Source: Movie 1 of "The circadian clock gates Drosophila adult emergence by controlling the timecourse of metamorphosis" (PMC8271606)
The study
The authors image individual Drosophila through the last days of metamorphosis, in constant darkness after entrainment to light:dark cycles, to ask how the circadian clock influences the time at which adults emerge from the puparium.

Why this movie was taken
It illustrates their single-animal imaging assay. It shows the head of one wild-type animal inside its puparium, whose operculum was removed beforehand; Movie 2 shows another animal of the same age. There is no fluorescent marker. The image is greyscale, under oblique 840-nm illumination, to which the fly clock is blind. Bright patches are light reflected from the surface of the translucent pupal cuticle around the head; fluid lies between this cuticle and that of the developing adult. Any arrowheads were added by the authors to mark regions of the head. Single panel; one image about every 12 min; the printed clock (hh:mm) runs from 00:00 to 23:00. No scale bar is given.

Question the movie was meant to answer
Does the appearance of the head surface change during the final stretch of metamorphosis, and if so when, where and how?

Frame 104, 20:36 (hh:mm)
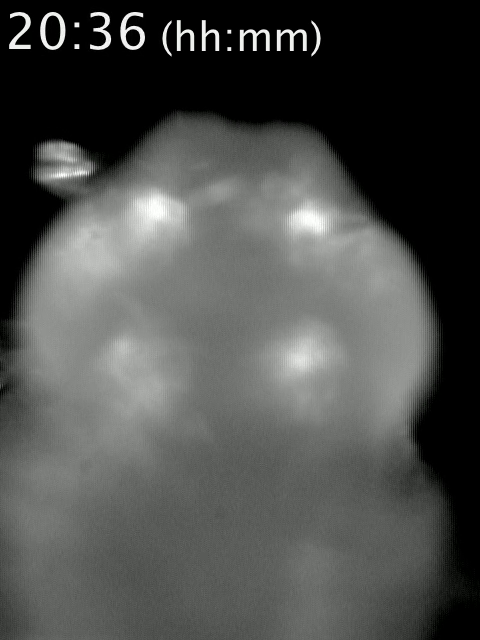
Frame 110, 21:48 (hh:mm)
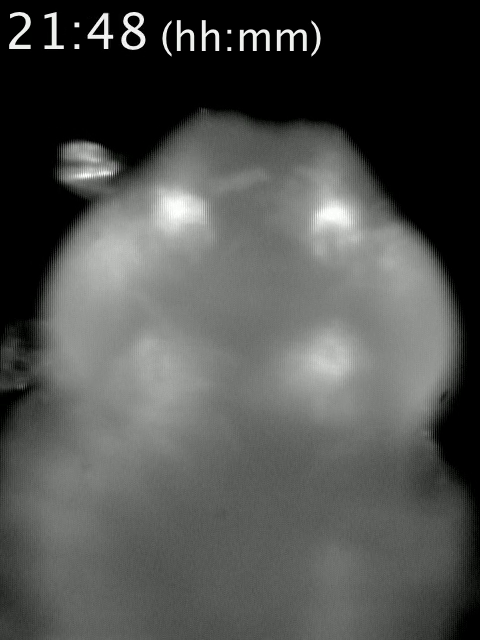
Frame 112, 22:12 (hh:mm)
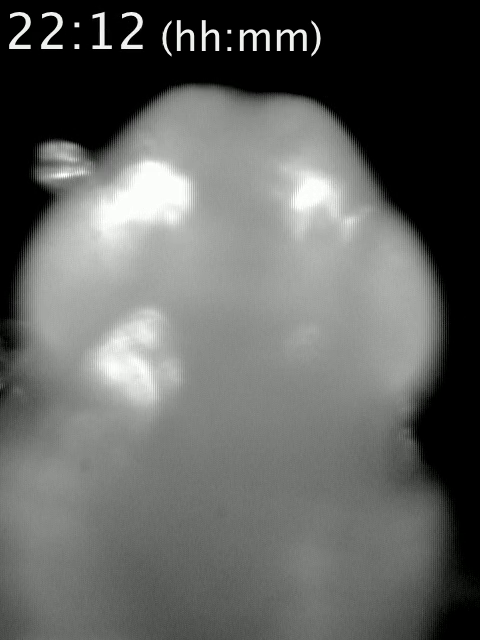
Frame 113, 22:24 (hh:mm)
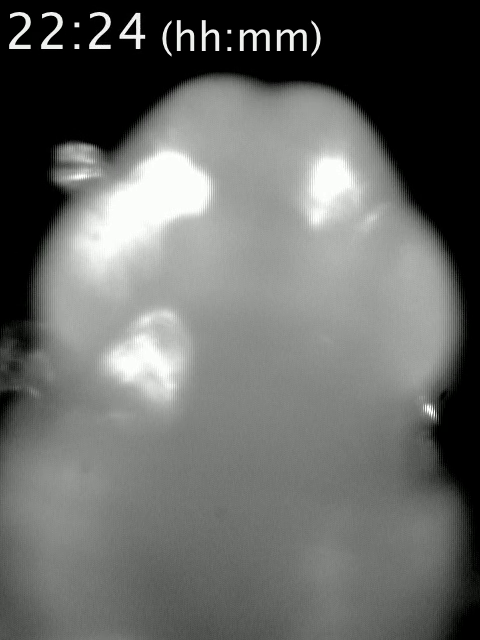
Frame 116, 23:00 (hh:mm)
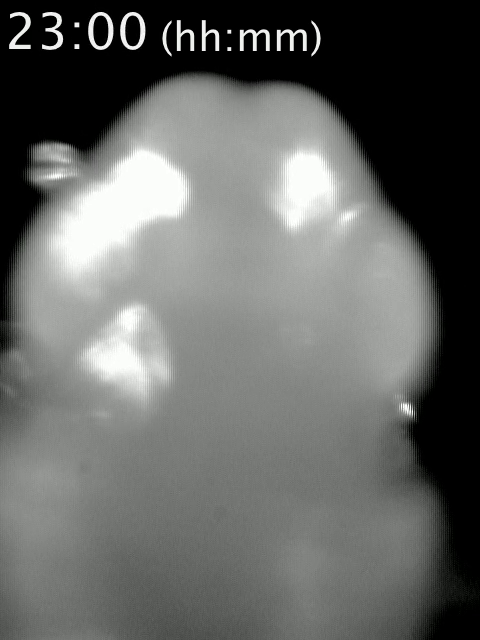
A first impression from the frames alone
The whole animal brightens in one 12-min step, which may be an optical event separate from the head push, such as air entry. Seen: between 22:00 and 22:12 the animal suddenly scatters more light. By the notes' measurements the mid-face gains over a quarter and the body and eyes about a tenth, while the adhering fragment barely changes. Diffuse brightness is then largely held, yet the front advances a further 3% of head width by 22:24, so brightening and advance do not run in proportion. Nor is it a mirror image of the earlier dimming: the body dimmed more than the face but recovers less. Established: insects fill the new tracheae with gas around ecdysis, and air-tissue interfaces scatter near-infrared light strongly. Inference: gas may enter head air sacs, tracheae or the space between the cuticles, giving a sharp landmark distinct from both resorption and muscular ptilinum extension. Stretching of the front alone poorly explains a brighter body. Movie 2 reportedly shows the same step.

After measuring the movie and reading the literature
Fly brightens inside before its head pushes out
About an hour before each recording ends, the middle of the fly's head and body suddenly scatters more infrared light (2 of 2 flies), and in the one fly where the order can be resolved this comes before most of the head push, perhaps because its new air tubes are filling with air.

Two limits come first. Nothing in these files detects gas, and the order of brightening and pushing is resolved in one animal of two.

What is seen: near the end of Movie 1, between 22:00 and 22:12, the mid-face brightens by 31%, the visible body by 15-18% and the eyes by about 10%, against about 1% normal face noise. A fragment stuck outside the animal does not brighten, so the lamp did not change. Movie 2 shows the same event (2 of 2 animals).

In Movie 1 the head pushes forward within the same step. Movie 2 separates the two. At 28:36 the face gains 21% and the mid-body 19%, while the front has made only 4-6 of some 40 px of travel, whichever edge threshold is used. One frame later the front surges 28 px and glare increases sevenfold, yet the mid-body gains only about 1%. A later 18-px push adds nothing to the mid-body. The first-step ratio map is two smooth midline lobes over face and body, and no mixture of neighbouring frames reproduces it. So, in that animal, a deep midline change leads. Not everything leads: side body and eyes brighten mainly with the push, so the 'whole animal in one step' is two components.

What is inferred: gas filling of adult airways, at about 50%. Tracheal filling precedes cuticle shedding in larvae, takes about a minute there, and air-filled fly tracheae reflect light. Against it, no tracheal outlines appear, and fine texture fell rather than rose. Contraction with a haemolymph shift, swallowed air, or fluid loss between the cuticles remain possible.

The source paper uses these images for gradual roughening and emergence. The passages, legends and figures examined do not mention the brightening. Figure S3 nevertheless shows many roughness traces jumping 1-2 h before emergence, uncommented; these probably contain the glare part, so the event is partly plotted.

The nearest opened paper, PMC7225733, describes tracheal filling before ecdysis, pharate-adult air sacs and ptilinum inflation. What remains as new is the label-free optical step and, in one animal, its place before most of the push. A 1999 paper on adult ecdysis physiology, seen only as a reference, may already give the adult sequence. This is most likely a known process made visible, useful as a possible timestamp rather than as a new mechanism. Imaging every 5-10 s with X-ray or transmitted light, and animals lacking eclosion hormone, would decide.

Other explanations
(a) Muscle contraction and haemolymph shift at the onset of the eclosion programme, changing internal scattering or tissue position without gas (about 27%). Fits timing, midline pattern and loss of texture; a gain held for about an hour is less expected of rhythmic muscle work. Not excluded.
(b) Air swallowed into the pharynx, oesophagus or crop (8%). Midline as well; another gas reading. Not excluded.
(c) Final fluid removal or air between the cuticles (about 10%). Expected to change surface glare first, yet the lower-left patch goes only 178->189 in step 1 and 244 one frame later; but the upper-left patch makes 59% of its rise in step 1, and loss of texture could fit a smoother surface. May contribute to step 2.
(d) Surface tilt or stretch from the head push alone (4%). Against: Movie 2 brightens with only 10-15% of the travel done; the 18-px push at 148->149 adds 0.0% in mid-body; slow forward creep of about 8-22 px over preceding hours (method-dependent) leaves the face flat in both movies. In favour: side body and eyes brighten chiefly with the push, so it probably explains that part and the glare.
(e) Lamp, exposure, veiling glare or frame blending (<1%): fragment constant, mid-body +1% when glare rises sevenfold, no single mixing fraction.

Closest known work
Nearest opened: PMC7225733: tracheal air filling normally precedes cuticle shedding; presumptive head and thoracic air sacs in the pharate adult; ptilinum inflation before eclosion, with video. What is left as new: an optical step in unlabelled infrared images and its place before most of the push, in one animal.
PMC12393706 (opened): larval filling takes about 1 min in controls, about 25 min in EH-receptor mutants. Different stage.
PMC3753266 (opened): air-filled tracheae in the fly eye reflect light and derive from head air sacs. Supports the optics, not the timing.
PMC5489222 (opened): ptilinum extension visible shortly before eclosion in time-lapse; no brightening found.
PMC5412940, PMC5319339 (opened): X-ray of blowfly puparia, gas movements at pupation and developing air sacs; no pre-eclosion gas step in the passages read.
PMC2942807, PMC4581697, PMC5158135 (opened): no adult filling time found.
PMC4736026 (abstract only): embryonic gas filling before hatching needs muscles.
Baker, McNabb and Truman 1999 (seen only in a reference list): from memory treats adult tracheal filling. An untested lead that could make this wholly known.

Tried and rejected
Lamp or exposure step: fragment constant. Veiling glare: mid-body +1% when saturated area rises sevenfold. Frame blending: mixing fractions from 0.0 to 0.94. Push alone: later push without brightening, and early brightening with little push at three edge thresholds. Drift: preceding registered ratios flat; next largest joint rise 6.5%/2.1% in Movie 2. New tracheal texture: sought and not found, it fell instead; no outlines by eye. Fixed debris boxes fell on near-black or uneven background and were discarded; the left-margin debris box in Movie 2 varied widely before and after, so Movie 2 has no clean external lamp reference. Small front-position jumps of 6-15 px in earlier frames at relative thresholds are edge-detection noise, absent at the absolute threshold. All ten literature searches found no open paper reporting this step.

